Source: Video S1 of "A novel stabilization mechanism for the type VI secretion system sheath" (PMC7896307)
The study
The T6SS is a multiprotein machine that bacteria use to deliver effector proteins into neighbouring cells. The authors use fluorescence microscopy of living bacteria, with genetics and biochemistry, to study how the sheath of the machine is built and supported in systems that have a short form of the core protein TssA.

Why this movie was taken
It is part of the basic description of the K1-T6SS of Pseudomonas putida, which had not been imaged by fluorescence before. The cells are an rpoN mutant of P. putida, used because it expresses more K1-T6SS; they are otherwise untreated. The sheath protein TssB1 is fused to superfolder GFP and expressed from its native locus (green). The greyscale image shows the cell bodies (probably phase contrast; the legend does not say). Single panel, widefield microscope with a 63x objective. One image every 2 s, 140 s in total, played at 7 frames/s. No clock or scale bar is visible in the two frames checked.

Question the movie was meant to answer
Where in the cells does the TssB1 signal appear, what form does it take, and does it change over time?

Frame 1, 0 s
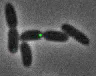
The T6SS is a contractile injection machine anchored in the cell envelope. In well-studied systems, a membrane complex holds a baseplate, from which TssB and TssC subunits polymerise into a sheath around an inner Hcp tube tipped by a VgrG spike. Sheath contraction drives tube, spike and effectors out of the cell, and the ATPase ClpV then dismantles the spent sheath so its subunits can be reused. TssA helps to start and guide assembly. TssB1-sfGFP therefore marks where sheath subunits concentrate, and the time series asks whether the K1 sheath of P. putida goes through such a cycle, in which cells and where.

At the start, one rod of this small cluster has concentrated TssB1 into a single bright focus just inside its pole, facing the tip of the next cell, possibly its recently separated sister. The other cells have no comparable structure, so at this moment sheath assembly is not synchronised among them, even in the rpoN background that raises K1 expression. The focus is compact rather than a filament crossing the cell. It could be a sheath just beginning to extend, a contracted one, one seen nearly end-on, or an inactive cluster of subunits; a single frame cannot separate these, but its later behaviour may.

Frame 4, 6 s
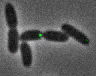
A second cell has probably begun to gather TssB1 at one site: the outermost rod of the chain shows a faint focus near its free pole at 6 s, where nothing stood out up to 4 s. Early polymerisation on a baseplate would produce such a local, weak signal, as a few sheath subunits are recruited from the diffuse cytoplasmic pool. It has been seen at only one time point, so it must persist or brighten to count as assembly; a sheath drifting into focus would look similar. This pole touches no visible neighbour, so if the focus is real, cell contact there is not needed to start it.

The first cell's TssB1 focus stays compact and bright at its pole, without clear extension or loss. Sheaths in *Vibrio cholerae* take some tens of seconds to extend or be dismantled, so six seconds of stability makes rapid growth less likely but still cannot distinguish a contracted sheath from a stalled or inactive one.

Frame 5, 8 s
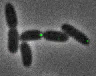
The outermost rod keeps its TssB1 at the free pole: the focus is still there at 8 s and is now brighter and tighter. It therefore meets the test set at 6 s, which makes recruitment of sheath subunits to one envelope site more likely, although a sheath moving into focus is not excluded. It remains a spot, with no visible elongation.

The middle rod may be starting too. A very faint TssB1 streak appears off-centre in its cell body, toward the end nearer the outermost rod, rather than at a pole. If it lasts, assembly sites are not restricted to poles; for now it is barely above background and seen only once.

In the first rod, the bright focus becomes rounder and loses its dim fringe on the cytoplasmic side. A short sheath contracting toward its polar baseplate could do this, but the shift is too small to tell from compression or slight movement, so I would not call it firing.

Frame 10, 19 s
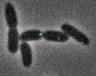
The outermost rod's TssB1 structure is mobile and changes form, which weakens my earlier picture of subunits recruited to one fixed envelope site. Its polar focus holds to 10 s, stretches inward at 12 s, becomes dim and patchy at 14-16 s, and is compact again by 19 s beside the lateral wall, about half a cell width from where it began. A short sheath could have extended and then contracted or come loose. Equally, one sheath could have been dismantled while another formed nearby, or a loose sheath could have tumbled through focus. Nothing here shows firing.

The middle rod's TssB1 persists at the same off-pole site and brightens gradually into a clear focus, as expected if subunits are polymerising onto a fixed baseplate. Foci are therefore not restricted to poles.

The first rod keeps its bright polar cluster, which shifts slightly inward from 14 s and gains a small cytoplasmic extension by 19 s. It is not being dismantled appreciably, but a stalled sheath or an aggregate remains possible.

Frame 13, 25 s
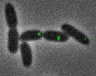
The middle rod now shows the clearest sheath assembly so far. From 19 to 25 s its TssB1 spot near the lateral wall gains more than twice its signal and lengthens modestly into a short rod whose inner end reaches about mid-width of the cell. The wall-side end stays in place while the inner end advances, as expected if a baseplate sits in the side envelope and new subunits join the distal end, where *V. cholerae* sheaths grow [PMC5511345]. A loose sheath rotating into the focal plane would be unlikely to keep one end fixed while gaining signal.

The outermost rod's TssB1 leaves the side wall after 21 s, falls to less than half its brightness at 23 s, then returns at 25 s to about its 21 s level in the cell interior, roughly half a cell width away. A structure that moves this far in 4 s is probably unanchored. Because the signal recovers, the dip at 23 s is better explained by movement through focus than by lost subunits, so disassembly cannot yet be claimed.

The first rod's cluster, bright through 23 s, is abruptly dimmer and slightly farther from the pole at 25 s. Release or the start of disassembly is possible, but this has been seen only once.

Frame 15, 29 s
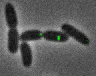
The middle rod's sheath gains TssB1 faster than it gains length. Between 25 and 29 s its wall-side end stays put and its length grows by less than a tenth, while its total signal rises by about half, mostly in the inner part, which comes to match the anchored end. Subunits joining a distal end that points partly out of the image plane, or a sheath tilting into focus, would both do this; faster filling of a fixed length is harder to explain if new subunits join only the tip. It has not shortened, so it has not visibly contracted.

The first rod's cluster stays weak after its drop at 25 s: it loses more by 27 s, then levels off at a little over half its 23 s signal. That makes a one-frame flicker unlikely and fits partial disassembly, probably of a spent sheath by ClpV, better than a stable aggregate. It has also moved back toward the pole, so its inward shift at 25 s was not a lasting departure; a loosely held or free remnant fits better.

The outermost rod's structure wanders back toward its free pole and is barely detectable by 29 s. An unanchored sheath near the end of disassembly is now plausible, although defocus could contribute.

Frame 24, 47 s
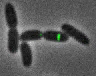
The middle rod's sheath is still being built. It holds its length until about 35 s, then lengthens by about two-fifths, from roughly half to nearly two-thirds of the cell width, by 47 s, while its total TssB1 rises in step. The wall-side end stays fixed and the inner end advances toward the opposite wall, fitting polymerisation at the distal end. Long TssA rides that end in *V. cholerae* [PMC6745524]; where short TssA sits is debated [PMC11106082], and it is not labelled here. Nearly 40 s after its first trace, the sheath has not contracted.

The other two structures lose TssB1, but not smoothly. The first rod's cluster nearly vanishes at 39 s, partly recovers by 43 s and remains as a faint polar spot at 47 s, so movement through focus adds to a real decline. The outermost rod's remnant fades near its pole and is gone by 39 s. Bleaching alone is unlikely, since the middle sheath brightens under the same light. Gradual disassembly, probably by ClpV, fits the overall loss and would return subunits to each cell's own pool.

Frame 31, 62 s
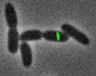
The middle rod has extended its sheath across almost the whole cell, so polymerisation has probably reached its geometric limit. The wall-side end stays near its original site while the distal end advances little until about 54 s, then reaches the opposite envelope at 58-62 s. As it arrives, the tip slides by about a sixth of a cell width toward mid-cell, and the sheath lengthens by roughly another tenth while leaning over. Late subunit addition against the far wall would push the tip along in this way, and in enteroaggregative *E. coli* sheaths slide like this when TagA, which helps to stop growth and hold the distal end, is missing [PMC6450956]. Total TssB1 hardly rises over these 4 s, however, so a completed sheath pivoting more fully into focus is equally possible. Any distal hold was not yet firm up to 62 s. The sheath has not contracted.

The first rod's polar remnant fades to the detection limit by 62 s, consistent with near-complete disassembly, although defocus could hide a last trace. Its loss over more than 35 s argues against a permanent aggregate.

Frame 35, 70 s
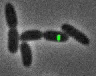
The middle rod has fired its sheath, the first convincing contraction in this movie. From 62 to 68 s the sheath stays fully extended, its distal tip creeping only slightly further along the far envelope. Between 68 and 70 s it shortens to roughly 70% of that length and becomes denser, while its total TssB1 stays the same within a few per cent. The end at its original assembly site stays put and the distal end withdraws from the opposite wall, as expected if the sheath contracts onto an anchored baseplate. Disassembly would remove signal; tilting out of focus could foreshorten the sheath, but so abrupt a change makes that less likely. *V. cholerae* sheaths contract to about half their length within 2 ms [PMC5511345]; blur and a saturated display probably hide part of the shortening here.

Assembly took about 50 s from the first trace and contraction under 2 s. The tube was probably driven through a side wall facing open medium, so contact there seems unnecessary, although neither Hcp nor effectors are labelled.

The tip slowed before firing, so a distal hold, TagA-like or purely geometric, is plausible but not shown. The wait at full length was only about 6-8 s; *P. aeruginosa* H1 sheaths, with short TssA, also contract very soon after assembling [PMC11106082].

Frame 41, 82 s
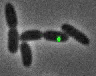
The middle rod's spent sheath is coming loose from its upright position, while its subunits are still in place. For about 4 s after firing it keeps its contracted length and its place at the side wall, so contraction was a single fast step followed by a pause. From 76 s it tilts. By 80 s it lies obliquely, its wall-side end displaced along the envelope by about a fifth of a cell width and slightly lifted; by 82 s that end is back near its original site and the sheath is a compact, still bright focus. Such rocking suggests a weakened hold on the baseplate. ClpV recognises contracted sheaths in other systems and could already be bound here, but total TssB1 at 82 s is only about a tenth lower than just after firing, no more than it varies between neighbouring frames. Tilting out of the focal plane explains the short outline without subunit loss.

The first rod shows a barely detectable TssB1 speck at 82 s, near the pole where its earlier cluster faded, no stronger than a one-frame flicker there at 64 s. A last remnant passing through focus fits better than a new assembly.

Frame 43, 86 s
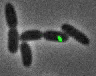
The middle rod's contracted sheath is still essentially intact and is moving as a short rigid rod, which fits a spent sheath losing its grip on the baseplate before much disassembly. From the compact form at 82 s it reopens at 84 s leaning the opposite way from 80 s, then shifts slightly toward the outermost rod by 86 s. Its wall-side end ends up displaced along the envelope by more than a quarter of a cell width from where it was at 82 s. A firmly anchored base should only pivot, so this slide favours partial or full detachment, although flexible attachment within the membrane is possible.

The sheath again reads as a short rod about half the cell width long, and its total TssB1 is back at the level seen just after firing, so the compact outline at 82 s was reorientation rather than subunit loss. If ClpV has begun extracting subunits, the effect is not yet visible.

The first rod's polar TssB1 speck is still displayed through 86 s, but it is unchanged and so close to the detection limit that compression may simply have carried it over. It does not brighten, and it cannot be called a new assembly.

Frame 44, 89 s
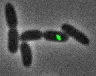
The middle rod's spent sheath now moves as a whole, which favours release from its firing site. Between 86 and 89 s the whole sheath shifts by about a sixth of a cell width, inward and back toward the first rod, with almost no change in tilt. Both ends move together; a sheath pivoting on a fixed baseplate would keep the wall-side end in place. That end is, however, no farther inside the cell than when the growing sheath was anchored, so a clear gap from the side wall cannot be claimed, and a loose tether is not excluded. The reversal of its earlier drift toward the outermost rod suggests passive jostling in the cytoplasm rather than directed transport.

The sheath keeps its contracted length and, as far as can be measured, all of its TssB1 nearly 20 s after contraction. Loosening therefore comes before bulk disassembly, and any ClpV extraction so far is too limited to see.

The first rod's polar speck is no longer detectable, which weakens the idea of a new assembly and fits a last remnant or signal near the detection limit.

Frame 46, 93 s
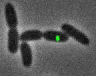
The middle rod's spent sheath is still swinging loosely near its firing wall. It barely moves from 89 to 91 s, then between 91 and 93 s turns from oblique to nearly perpendicular to the wall. Its inner end withdraws slightly, while the wall-side end shifts by about a sixth of a cell width toward the first rod and again abuts the side envelope. A free rod jostled by the cytoplasm could do this, but so could one on a flexible tether; its return to the wall close to the firing site keeps the tether possible.

The sheath also looks slightly shorter, and its total TssB1 is lower than at 89 s by about a sixth. This could be the first visible subunit loss, probably through ClpV, but tilting out of focus would look the same, and a dip nearly as large at 82 s was fully recovered; only a continued decline would settle it.

No other rod shows a TssB1 structure, including the first rod, where the polar speck stays absent, so no new assembly has visibly begun.

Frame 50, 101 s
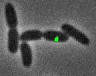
The middle rod's spent sheath remains largely assembled about 30 s after firing, so bulk disassembly is slow to start. It regains a little length at 95-97 s, so tilt explains at least part of the shortening at 93 s, and by 99 s it is shorter again. Its total TssB1, though, does not return to the 89 s level: by 101 s it is about a fifth lower. Slow early extraction by ClpV would do this, but bleaching or a small focus change could account for so modest a drift.

The sheath holds nearly perpendicular to the side wall until 99 s. Between 99 and 101 s it tilts, and its wall-side end slides along the envelope toward the first rod by roughly a fifth of a cell width. A rigid, fixed baseplate would not allow this, but the end repeatedly stays at or returns to the same wall. A loose tether therefore fits at least as well as free diffusion, although the narrow cell could also confine a detached sheath there.

No other rod shows new TssB1 assembly.

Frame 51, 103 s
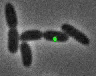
The middle rod's spent sheath keeps drifting beside its wall toward the first rod, now as a more compact body. Between 101 and 103 s its centre moves by about a sixth of a cell width, mainly because the inner end swings over by about a quarter of a cell width while the wall-side end moves little; the sheath straightens from oblique to nearly perpendicular. Added to the slide just before, the former base has moved about a quarter of a cell width in 4 s. That shifts the balance back toward a detached sheath confined beside the envelope, although a long, flexible tether is not excluded.

TssB1 now forms a rounder focus with a bright core and a slightly smaller outline. This may be early subunit loss, probably through ClpV, and the total signal is slightly lower again, but the 82 s focus looked similar and became a rod again by 86 s, so reorientation could explain the shape. Only continued shrinkage and dimming would show disassembly. No other rod has begun a visible TssB1 structure.

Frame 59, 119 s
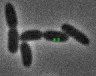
The middle rod is now dismantling its spent sheath, meeting the test set at 103 s: the outline shrinks and TssB1 dims together. Apart from a brief elongation at 105-107 s, the sheath stays compact and bright until about 109 s. It becomes smaller and less intense at 111-115 s, then breaks up into two weak patches at 117 s, which are clearly separate at 119 s. The steep loss therefore began about 40 s after contraction and removed about half of the remaining signal in about 10 s. Bleaching would not produce such a late, steep fall, and defocus alone would not readily yield two spots.

ClpV probably drives this by pulling on TssC, as in *V. cholerae* [PMC4632598], which would free TssB1 for reuse. The two spots, a little over a third of a cell width apart along the side wall, may be fragments of one sheath. The one nearer the outermost rod could instead be a new assembly; compression makes faint shapes unreliable, so persistence or growth must decide. No other rod shows new TssB1 assembly.

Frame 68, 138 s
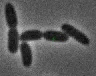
The middle rod has nearly finished dismantling its spent sheath, leaving a small, mobile TssB1 remnant. The two patches run together at 122 s and dim further at 124 s, forming one irregular patch by 126-128 s that still holds about a third of the 107 s signal. This weakens the idea of a new assembly and of lasting separation into fragments; one patchy remnant fits better. TssB1 then falls sharply by 130 s to barely visible specks at 132 s. It reappears weakly in the cell interior at 134 s, on the side nearer the outermost rod, and by 138 s has crossed about two-thirds of a cell width toward the first rod, dimming as it goes. That brief return probably reflects a loose piece moving through focus, since it neither grows nor stays at one site.

The steep phase of disassembly thus took roughly 20 s, from about 109 to 130 s. Freed subunits presumably rejoin the cytoplasmic pool, but no rod has visibly started a new sheath. The middle rod has gone through nearly one full cycle of about two minutes: about 50 s of assembly, contraction within 2 s, a lag of about 40 s, then disassembly, probably by ClpV.

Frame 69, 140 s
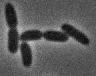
The middle rod's last TssB1 remnant drops almost to background between 138 and 140 s, leaving only traces near the side wall, so its sheath is at or near the end of disassembly. A similar fade at 132 s was followed by a brief return, so this remnant may again have moved out of focus. Either way, it did not grow into a new assembly.

The movie ends with no distinct sheath in any of the six rods. The outermost rod has gone about 100 s, and the first rod at least 50 s, without visibly building another, although their old structures should have returned subunits to the pool. Starting a new sheath, perhaps by forming a membrane complex and baseplate, may therefore limit the cycle more than TssB1 supply. This is a guess from few cells, and the diffuse TssB1 pool is too faint to appear here, so supply cannot be judged directly. TssB1 thus forms transient polar or lateral structures, and one sheath was followed from assembly through contraction to near-complete loss.

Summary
The T6SS builds a sheath of TssB and TssC on an envelope baseplate. Contraction expels the inner tube, and in other systems ClpV then dismantles the sheath for reuse. Only TssB1 is labelled here.

Three of six rods show TssB1 structures, each at a different stage. The middle rod goes through nearly a whole cycle of about two minutes. A trace appears near its side wall at 8 s and grows from that fixed end to about mid-width of the cell by 25 s, reaching the opposite envelope at 58-62 s. The sheath stays extended until 68 s, then shortens by about 30% by 70 s and becomes denser without losing TssB1, as expected for contraction onto its base. Its wall-side end slides from about 80 s; its signal drifts down slowly after 89 s, falls steeply from about 109 s and is nearly gone by 140 s, probably through ClpV.

The first rod's polar cluster, present at 0 s, fades unevenly from 25 s to about 62 s. The outermost rod's focus, first seen at 6 s, moves about and is lost by 39 s. Both could be spent sheaths, but neither was seen firing.

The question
The movie answers the question clearly for form and change, and partly for location. TssB1 forms discrete foci and rods inside cells, usually no more than one per cell and in only three of six. They lie near a pole (first rod, 0 s; outermost rod, 6-10 s) or at a side wall (middle rod, 25 s), so they are not restricted to poles; too few cells are shown to define a preference. The structures are dynamic: the middle rod's sheath extends (25-62 s), contracts (68-70 s), rocks and drifts (80-103 s) and disappears (109-140 s). Only this one cycle was followed. Widefield focus and compression limit its detail, and any diffuse TssB1 is too faint to be displayed.

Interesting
1. The sheath waits only about 6-8 s at full length before firing, its tip slowing but not quite still at the far envelope. A distal protein might hold it there, or the wall might simply block growth. TagB1 is a candidate: the study's legends report that sheaths lacking it contract before full extension, and in the companion movie TagB1 foci accumulate over tens of seconds and vanish abruptly. Confidence: moderate for the pause, low for the cause here. Test: image TssB1 with TagB1 and TssA in the same cell, and measure tip position and extended lifetime with and without TagB1.

2. The contracted sheath stays bright for about 40 s, losing perhaps a fifth of its signal late in that period, and moves along the wall before the steep loss. Release from the baseplate may precede bulk disassembly, or a loose tether may persist. Confidence: high for the lag, moderate for release. Test: image TssB1 with labelled ClpV and a baseplate or membrane-complex protein, in wild type and a *clpV* mutant.

3. The middle rod fires from a side wall with no visible neighbour, and no emptied cell visibly starts another sheath. Contact may be unnecessary, and initiation, rather than subunit supply, may limit the cycle. Confidence: moderate for contact, low for initiation. Test: map firing sites in isolated and crowded cells; track membrane complexes and the diffuse TssB1 pool over longer movies.

